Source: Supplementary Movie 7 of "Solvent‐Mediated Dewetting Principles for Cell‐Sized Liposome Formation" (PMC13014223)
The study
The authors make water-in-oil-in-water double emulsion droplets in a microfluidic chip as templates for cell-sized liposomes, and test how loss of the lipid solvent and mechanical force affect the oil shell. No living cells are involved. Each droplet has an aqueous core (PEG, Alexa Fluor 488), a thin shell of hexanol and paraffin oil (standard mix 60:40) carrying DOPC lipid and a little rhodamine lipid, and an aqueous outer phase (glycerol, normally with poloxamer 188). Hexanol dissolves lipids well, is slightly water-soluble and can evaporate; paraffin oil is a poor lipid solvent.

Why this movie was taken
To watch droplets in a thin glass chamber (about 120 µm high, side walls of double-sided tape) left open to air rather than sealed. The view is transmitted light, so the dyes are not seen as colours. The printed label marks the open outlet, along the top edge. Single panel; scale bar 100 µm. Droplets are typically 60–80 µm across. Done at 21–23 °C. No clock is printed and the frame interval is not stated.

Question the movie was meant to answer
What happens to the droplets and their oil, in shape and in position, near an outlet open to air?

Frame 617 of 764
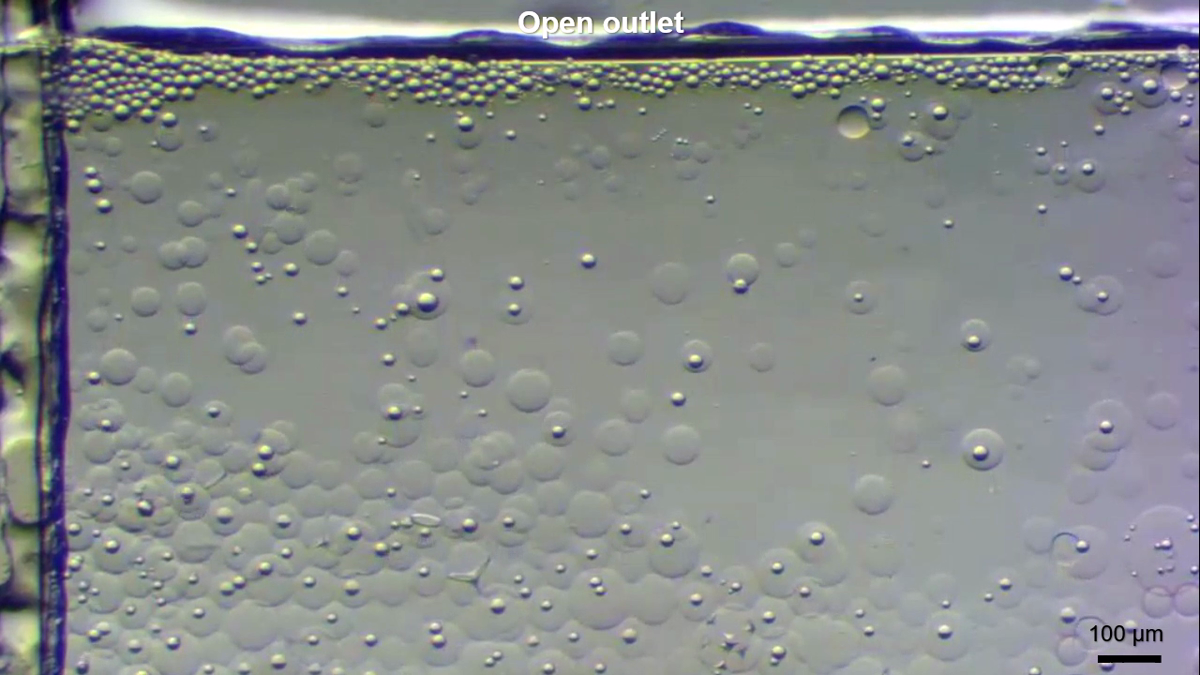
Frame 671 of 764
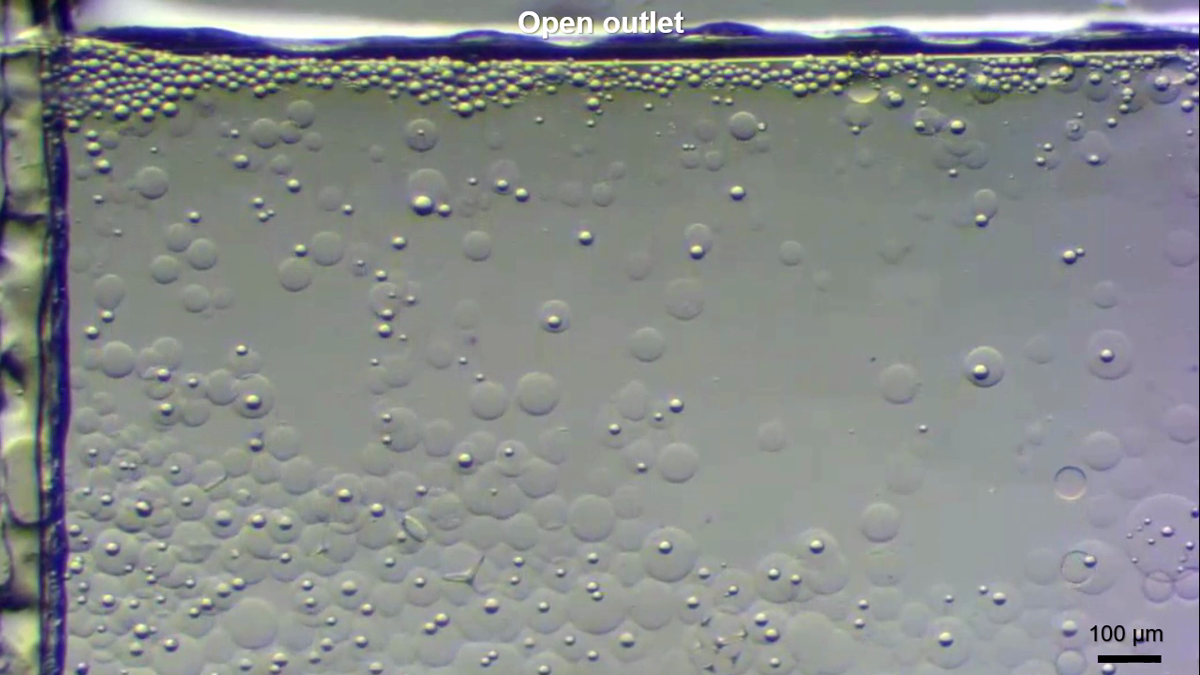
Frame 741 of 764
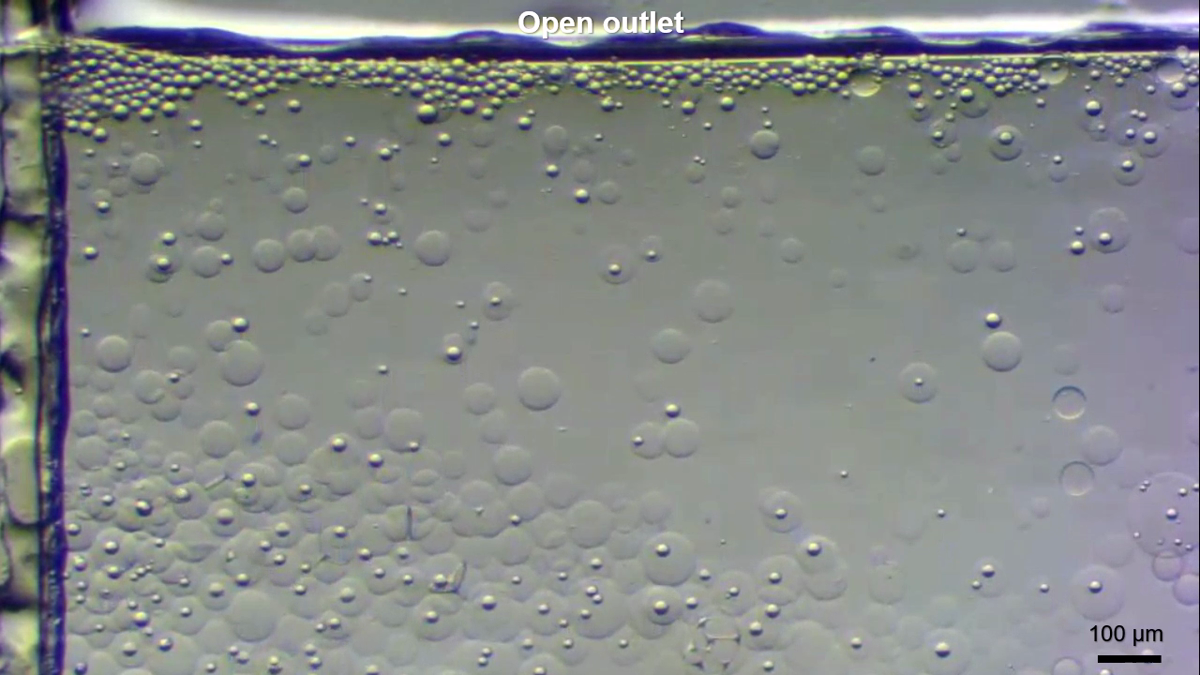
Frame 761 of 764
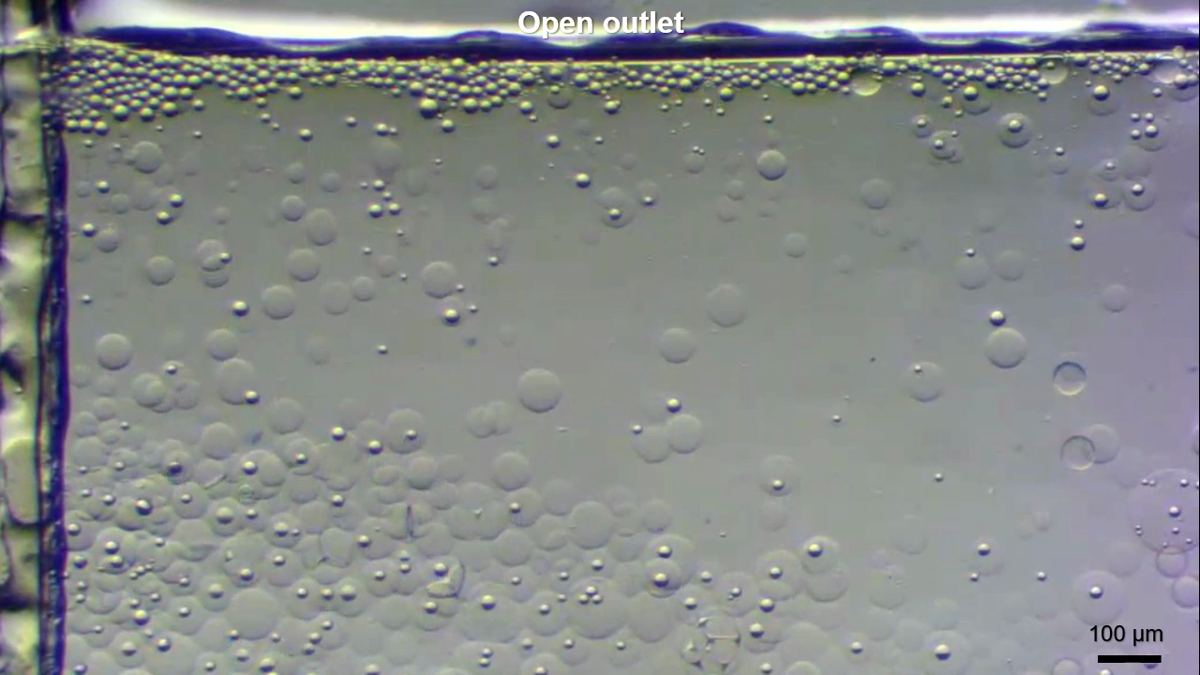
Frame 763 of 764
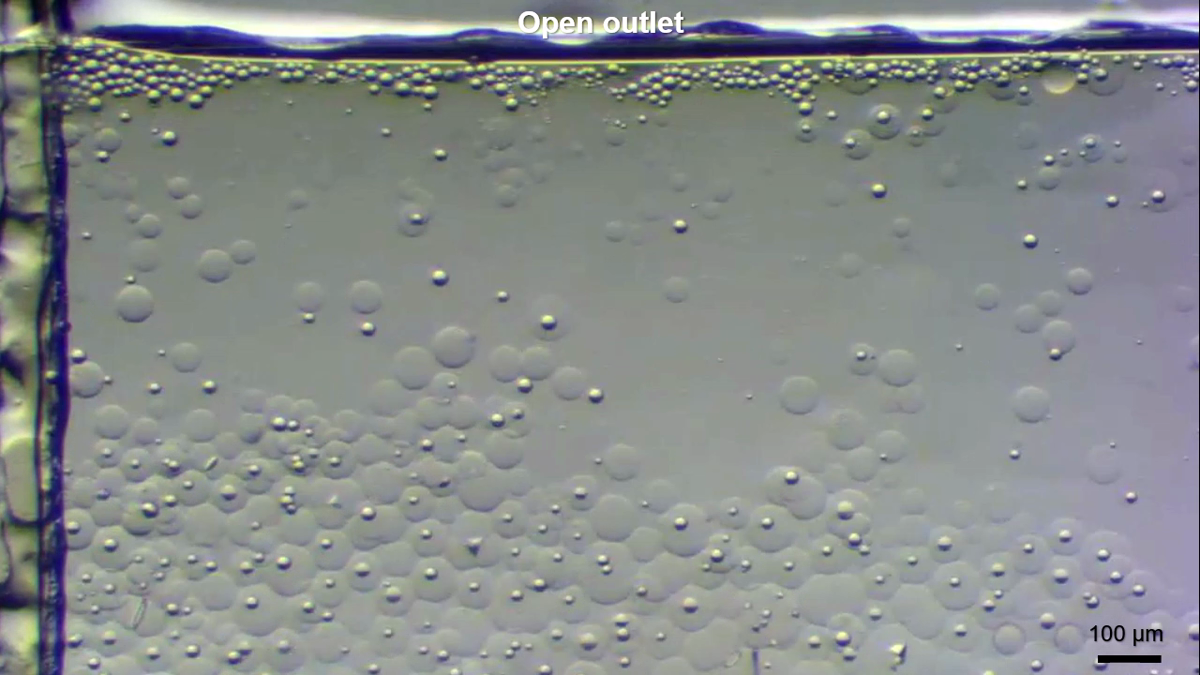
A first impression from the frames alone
A core changes stream as it loses its oil, while its bead keeps going. Seen: core and bead move outward together to about frame 688. The core then slows, stops near frame 725 and is still drifting back at 761, some 40-45 µm from its furthest point by my estimate. The bead keeps nearly its earlier outward pace, passing from the core's centre to its leading rim and then clear of it. Inference: oil buoyancy held the core in the outward upper stream, and losing the oil let it sink through the zero-velocity height into the return stream. A smooth slow-stop-reverse course fits gradual sinking better than two stacked objects already in different streams, which should part at once. If so, oil release sorts a liposome automatically. Another separated core kept advancing, so the effect is not universal.

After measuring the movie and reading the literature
Vesicle stops and reverses before shedding its droplet
Near an evaporating edge, a water-filled vesicle rides outward with its oil droplet, slows, stops and drifts back while the droplet goes on, much as the authors already describe; in all five such pairs tracked the vesicle had stopped or turned by the time the droplet cleared it in view, and one pair never parted, so stopping is not proof that the oil has been released.

Untested first: the movie records no height, and density matching cannot be done here. The cause of the reversal is therefore inference.

Water evaporating at the open edge is said to drive an upper stream outward and a lower one back. A vesicle core still carrying its oil droplet (bead) may feel both.

The reported event is real. A core about 65 µm across and its bead travel together from frame 629 to 707, at about 1.1 px per frame. The core slows smoothly, stops near 720 and drifts back about 47 µm by 761. The bead moves to the leading rim, clears it near 731 and ends about 122 µm away. No splice falls in this interval, and nearby beads keep a steady median speed.

How general is it? Of 27 tracked pairings that moved outward together, the bead cleared the core in view in 7. In 5 the bead went ahead, and in all 5 the core had stopped or turned by clearing. One of these pairs hung together, 35-37 px apart for 40 frames, after the same slowing. In the other 2 the core went outward ahead of its bead, which speaks against simple automatic sorting. The search misses many cores, so these are not rates.

The first reader's cause, loss of oil lets the core sink, is close to the authors' own account and Figure 6b. It may contribute. But the argument that a smooth course favours sinking is weakened: the pair that did not part slowed just as smoothly. A pair swinging across two streams, later parting or hanging on, fits better. Rotation and contact are not seen.

The target bead also slowed as the gap opened (ratio 0.68), whereas two of the other beads that got ahead sped up. That could be a tether, but no strand is visible. One other bead, of 216 bright tracks, reversed and returned about 256 µm to a core's rim; its starting core is inferred. The authors show tethers with tweezers.

Against my reading: overlap in view is not contact; a neighbouring core turned at about the same time, so a local change in the lower stream is not excluded; and core 314, which I first counted as a bare core that reversed, had a bead beside it and is withdrawn.

Other movies cannot test this. Verdict: a well-resolved case of a mechanism already in the source paper. What remains is the order of events and a caution that stopping is not release.

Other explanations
1. Rotation of a still-attached pair during slowing. For: pair 328, and 5 of 5 cores stopped or turning at clearing. Against: cannot explain the later 78 px gap in the target; rotation itself is not seen. Probability 0.5 for the slowing phase.
2. Free sinking after complete release. For: densities and the side-view sketch. Against: pair 328; and my Stokes estimate (33 µm radius, 3 kg/m3 excess) is about 7 µm/s, while slowing and reversal spread over about 50 frames. The frame interval is unstated; about 1 s/frame is inferred from Note S6 speeds, so this is weak. Probability 0.3.
3. Target still tethered after apparent separation. For: its bead slows to about 0.8 px/frame as the gap opens, whereas beads 346 and 329 sped up after clearing, to about -1.6 px/frame. Against: no strand seen, still separating at the end, and bead 374 held its speed at clearing then read slower near the end of the record. Probability 0.3.
4. Local flow reversal at constant height. Against: nearby beads steady. For: a smaller neighbouring core turned at about the same time, and the lower stream was not measured. Probability 0.12.
5. Objects stacked by chance. Against: about 80 frames at one speed within 3 px. Probability 0.05.
6. Splice, drift or tracking error. Against: checks and overlays in checks. Probability below 0.02.

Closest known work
Nearest: PMC13014223 (source, opened). Same event, cause and geometry. Left as new: the order (core stopped or turned at clearing in 5 of 5 bead-ahead cases), 1 pair of those 5 that did not part, and 2 of 7 cores that led their beads outward.
PMC11618511 (opened in part): buoyancy puts oil droplets and double emulsions at different heights of a flow profile; same sorting idea, one-way driven flow, no dewetting in that step.
PMC4735860 (opened in part): octanol pocket splits off, helped by shear; no evaporation counterflow in the passages read.
PMC8609574 (opened in part): vesicles purified from octanol droplets by stream bifurcation, and mentions a density-based filter; different mechanism.
PMC13102286 (opened in part): shear can hinder dewetting and stalled pairs need centrifugation; no counterflow reversal in the passages read.

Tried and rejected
Withdrawn: my earlier use of core 314 as a bare core reversing with no bead involved. A check puts a bead 16 px from its centre at frame 681, close to its turn (677), and a check shows beads beside it. Core 308 turned near a dark residue, so it is not used either.
The first bead-linking script returned nothing (replaced by). The first search for reversing cores found 5 tracks of 417, including the target; track 188 was not inspected. The pair search in a check is not a complete census: cores under beads and in the crowd are missed, some pairings share a core or bead, and only 14 of 27 plus all 7 clearings were checked by eye. Cores 164 and 330 end near the rim, where tracking is poor. The high-contrast look for a strand was negative but compression could hide one. Height from focus was not measured. Speeds across frames 443-449 are not used.

